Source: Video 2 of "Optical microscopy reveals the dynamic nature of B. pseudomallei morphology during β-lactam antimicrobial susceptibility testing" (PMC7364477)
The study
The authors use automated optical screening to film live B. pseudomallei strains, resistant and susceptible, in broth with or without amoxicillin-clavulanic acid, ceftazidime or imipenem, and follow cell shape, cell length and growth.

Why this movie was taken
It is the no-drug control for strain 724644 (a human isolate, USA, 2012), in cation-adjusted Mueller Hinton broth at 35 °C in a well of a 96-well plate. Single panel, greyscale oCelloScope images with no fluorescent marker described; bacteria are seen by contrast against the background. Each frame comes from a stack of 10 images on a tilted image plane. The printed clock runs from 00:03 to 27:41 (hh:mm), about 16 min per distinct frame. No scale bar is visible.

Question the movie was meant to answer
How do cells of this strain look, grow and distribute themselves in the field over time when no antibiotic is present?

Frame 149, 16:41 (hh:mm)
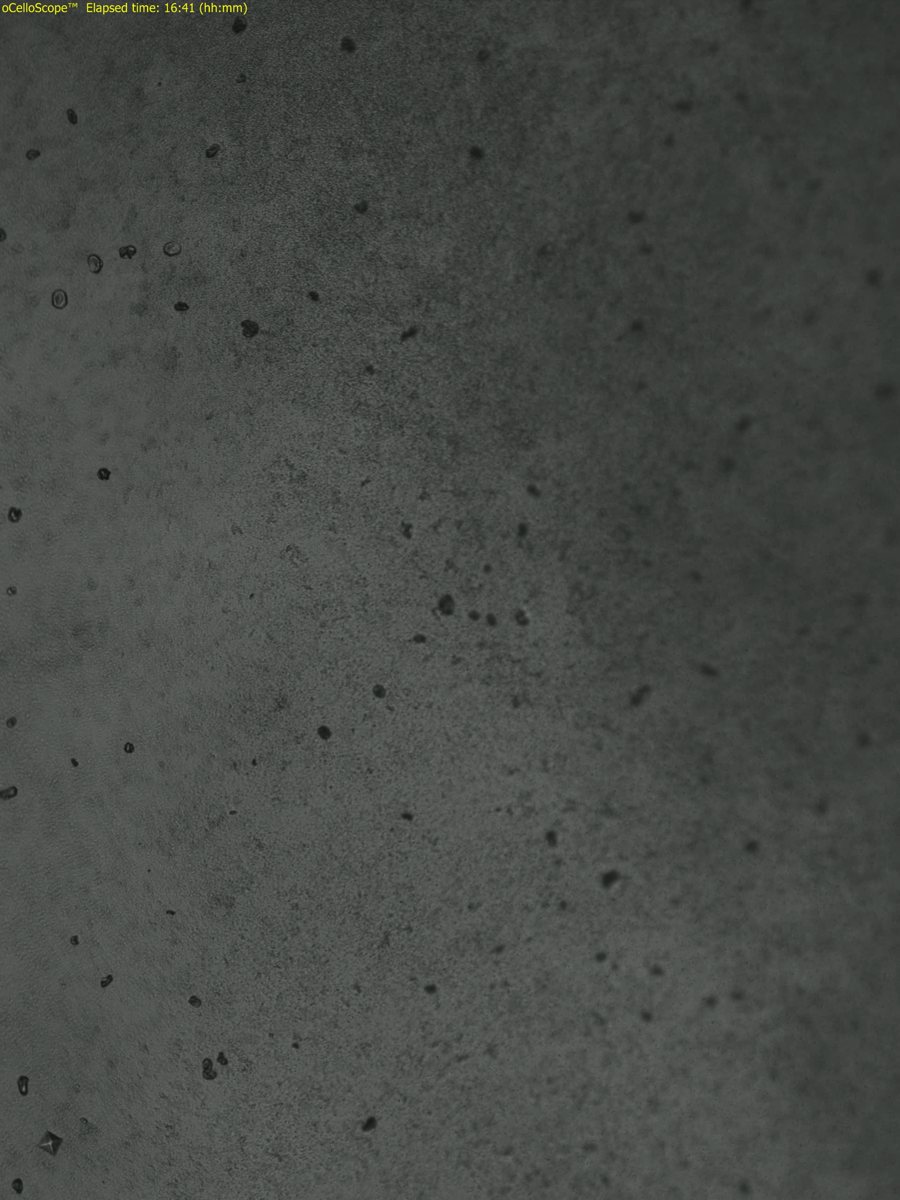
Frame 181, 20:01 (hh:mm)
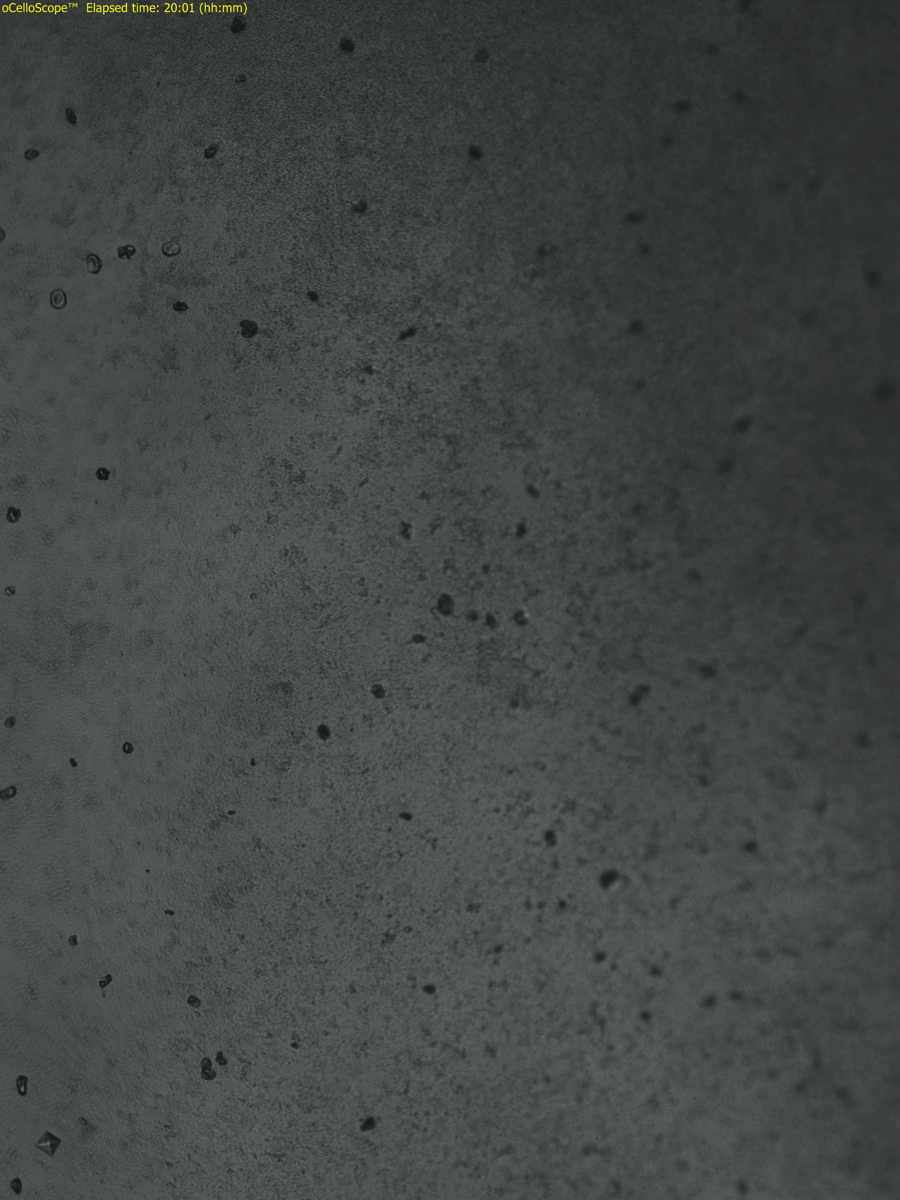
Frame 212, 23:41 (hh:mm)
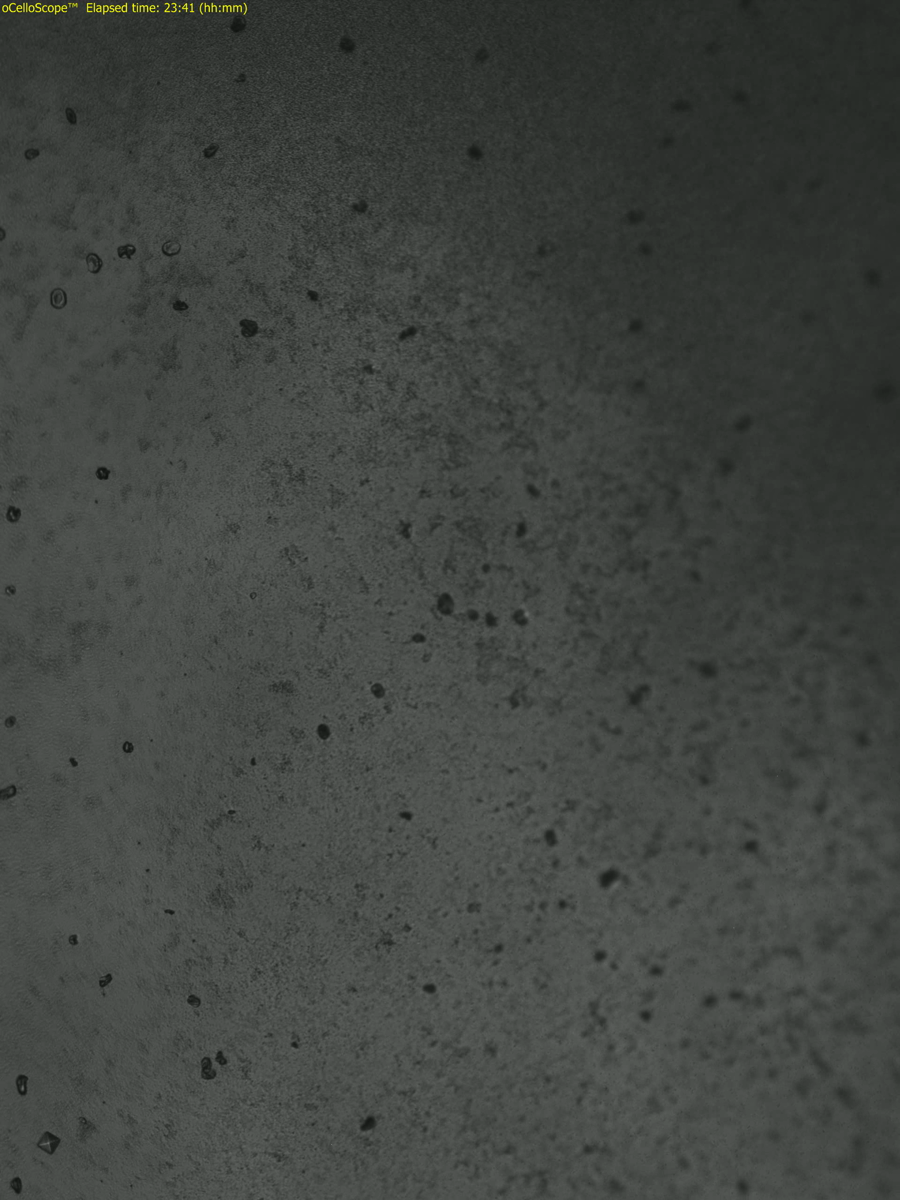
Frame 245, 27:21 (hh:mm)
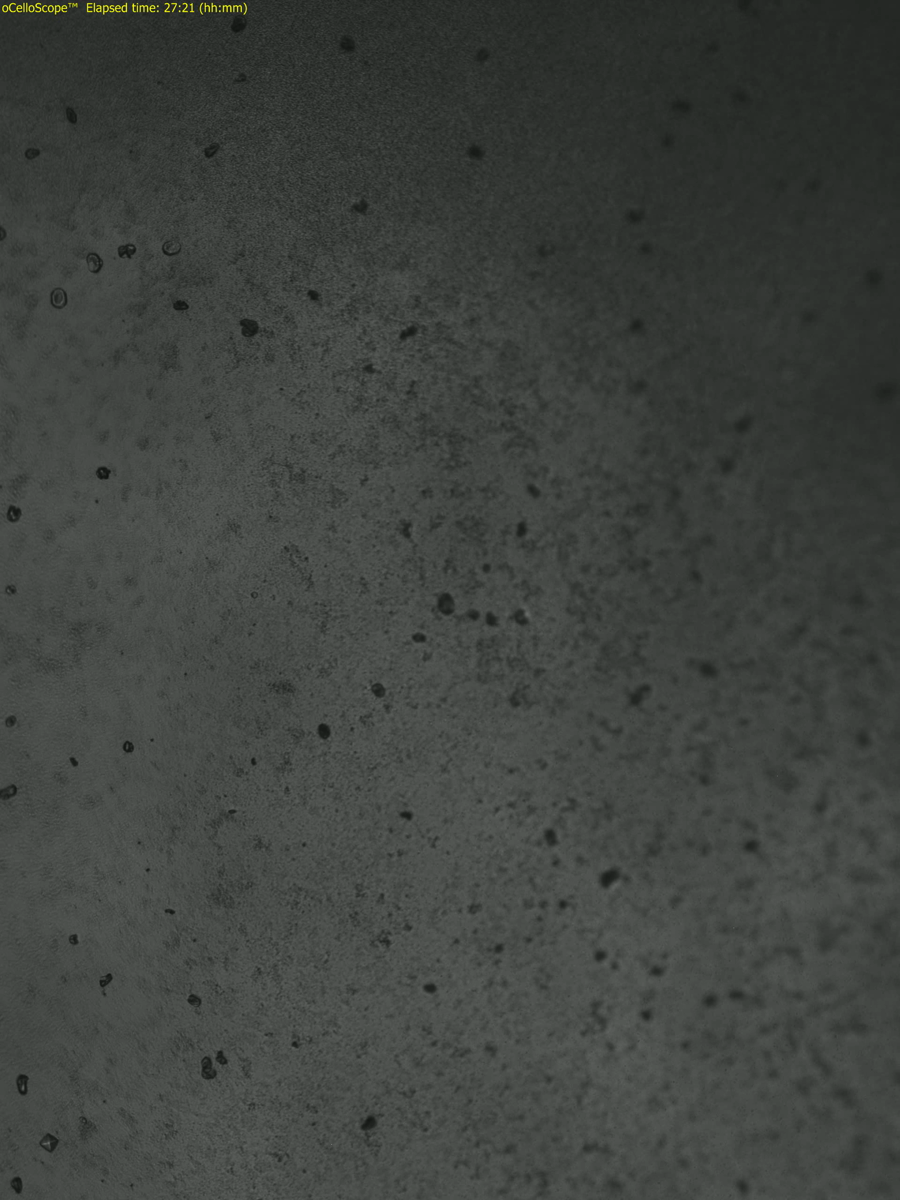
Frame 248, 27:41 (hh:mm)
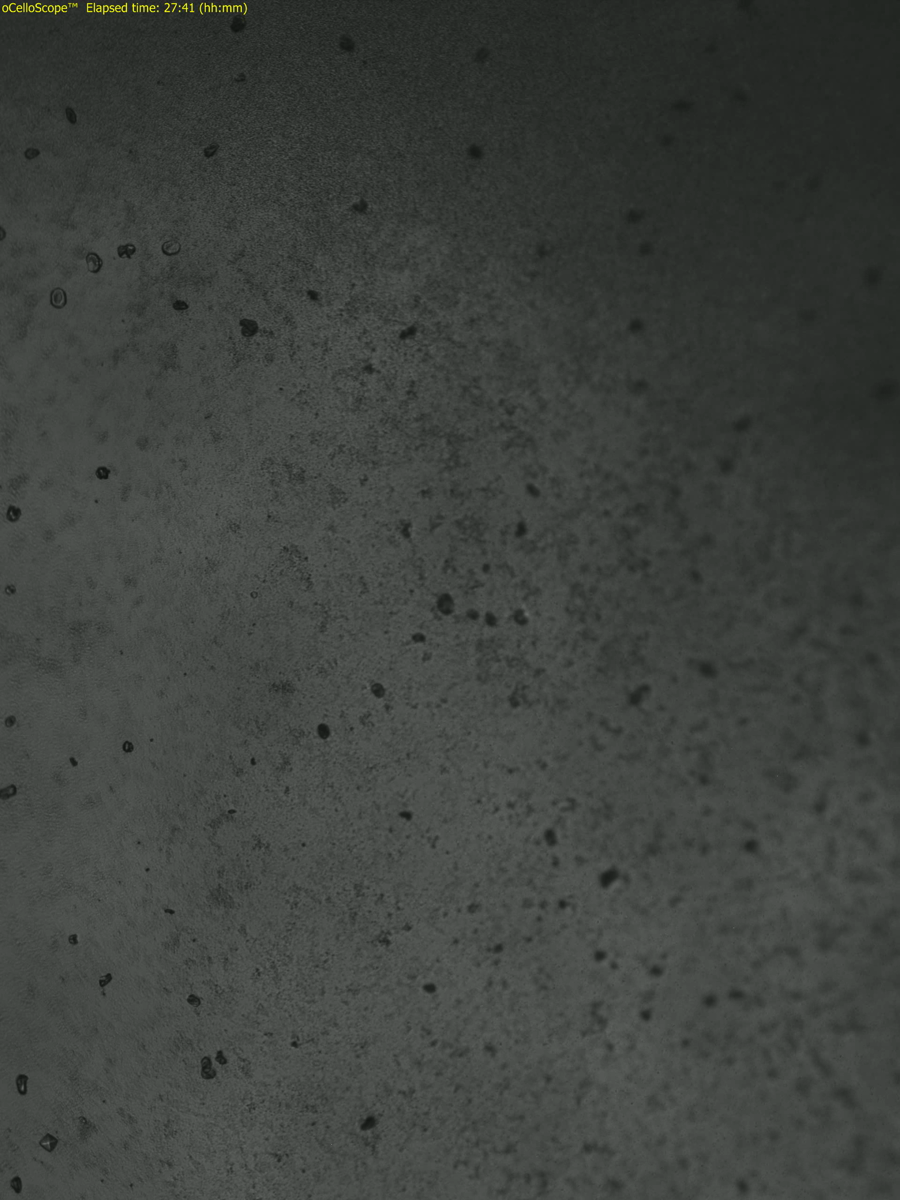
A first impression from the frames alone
One faceted crystal shrinks while its neighbours stay stable. Seen (close measurement recorded in the notes): the bipyramid holds its size from about 15:21 to 23:00, then its corners round and it loses about a quarter of its visible area, while the oval and ring-like bodies keep theirs. Established: a metastable hydrate can dissolve beside a more stable form of the same salt. Inference: two mineral forms coexist, possibly calcium oxalate dihydrate and monohydrate, or late cell chemistry (pH change, oxalate use) makes the broth undersaturated for this form only. The delay of about eight hours suggests a late metabolic or chemical change in a culture that otherwise looks static. Only one such crystal is available.

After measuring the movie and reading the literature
One pyramid-shaped crystal dissolves among stable neighbours
In one old, drug-free culture of Burkholderia pseudomallei, the only clearly pyramid-shaped crystal in view keeps its size for about eight hours and then starts to shrink, losing about a third of its visible area, while no other clearly focused body loses a comparable share.

Two things cannot be tested here: what the crystal is made of, and why it dissolves. There is one bipyramid in one movie.

As this drug-free culture ages, many dark bodies grow in the field from about 14 h. One, near the lower left corner, is a square bipyramid with a bright cross; the others are ovals, rings and clusters. The text searched and all figures and supplements viewed do not mention them.

The observation holds. By its outer edge the bipyramid reaches about 340 px2, stays there for roughly eight hours, then shrinks to 228 px2 in the last frame. A broken line puts the onset at 23.24±0.13 h, with a quarter of the residual of a straight line. All six widths fall, the corners blunt, the cross stays central and the edge stays sharp, so turning or defocus is unlikely. The loss is 25-31% at four thresholds, whereas ten sharp neighbours gave 40 ratios, none below 0.97. In a survey of 46 dark bodies, 43 of the other 45 stayed at 0.91 or above. The exceptions were a soft clump (0.83) and a sharp ring (0.88); remeasured, the ring gave 0.93-0.96, so a small loss there remains possible. Simple thresholding had misread the bipyramid, which has one pale face.

The best reading is dissolution of a more soluble form beside a less soluble one. The bipyramid also stopped growing first, as that predicts, though at one threshold only by a single time step. Calcium oxalate dihydrate beside monohydrate is the leading identity: bipyramids are its habit and it gives way to monohydrate, and Burkholderia make oxalate. This is inference.

The delay speaks against a plain solubility gap. Most sharp neighbours had nearly stopped growing by 17-19 h, yet loss began at 23.2 h. Surface protection that fails, a late change in the broth, or a local cause at this crystal could each explain it. Recession is uneven by side, which keeps the local cause open.

Repetition is not testable. The low-amoxicillin-clavulanate movie shows 17 dark bodies, none a clear bipyramid, and ends at 20:01; the other four showed none.

The nearest paper opened, on kidney stones (PMC6137216), already describes loss of dihydrate bipyramids. What is left as new is a timed record in a B. pseudomallei broth. Raman mapping, more wells filmed past 24 h, and cell-free spent broth would decide the rest.

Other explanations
1. Rotation, tilt or defocus: about 3%; cross central, gradient unchanged, all six widths fall. 2. Brightness or threshold drift: about 2%; lower-left background drifts only 74.0 to 72.1 grey levels over frames 207-249, and ten sharp controls hold at four thresholds. 3. Struvite or another phosphate salt dissolving with a pH change: about 20%; ammonia from growth is plausible, but a square bipyramid is not struvite's usual habit (established knowledge). Untested. 4. Same mineral as the neighbours, dissolving for a local reason (defects, touching cells, microenvironment): about 25%; uneven recession and dark specks beside it after about frame 222 fit this, recession on all sides fits it less well. Untested. 5. Drug or original medium precipitate: under 5%; described as a no-drug well, and the body appears only at about 14 h.

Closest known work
Nearest opened: PMC6137216 (passages): calcium oxalate starts as tetragonal bipyramids of dihydrate and gives way to monohydrate; dihydrate in kidney stones dissolves. Same: loss of the bipyramidal form. Differs: stones, not a bacterial broth; no timed loss of one crystal after a plateau found in the passages. PMC5028181 (passages): oxalate synthesis by B. mallei and its role in stationary-phase survival of Burkholderia; no crystals in the passages read. PMC10576180 (keyword passages; abstract): quorum-sensing-dependent oxalate secretion in B. glumae; keyword search gave no calcium oxalate passage. Abstract only: PMC8401856 (medium chemistry sets weddellite/whewellite) and PMC4025188 (whewellite loss possibly by oxalotrophic bacteria). Left as new: one timed record of a faceted crystal growing, pausing and dissolving in a B. pseudomallei culture; searches found no such record, within the open-access literature and title/abstract matching only.

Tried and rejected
Fixed-threshold area for the bipyramid: unreliable. Four-fold orientation fit: failed in several frames; where it worked it changed by about 5 degrees as corners rounded, so it is weak evidence only. New bodies after frame 207: none passed the detector, but small specks are below its limit. Mass transfer to neighbours: +1-3% is too small and threshold-sensitive to claim. A particle present from the start of Video 3 falls about 84 to 78 px2 over the whole movie: slow, different shape, not counted as a repeat. No scale bar, so no micrometre sizes. No composition, pH or live-cell test is possible here.

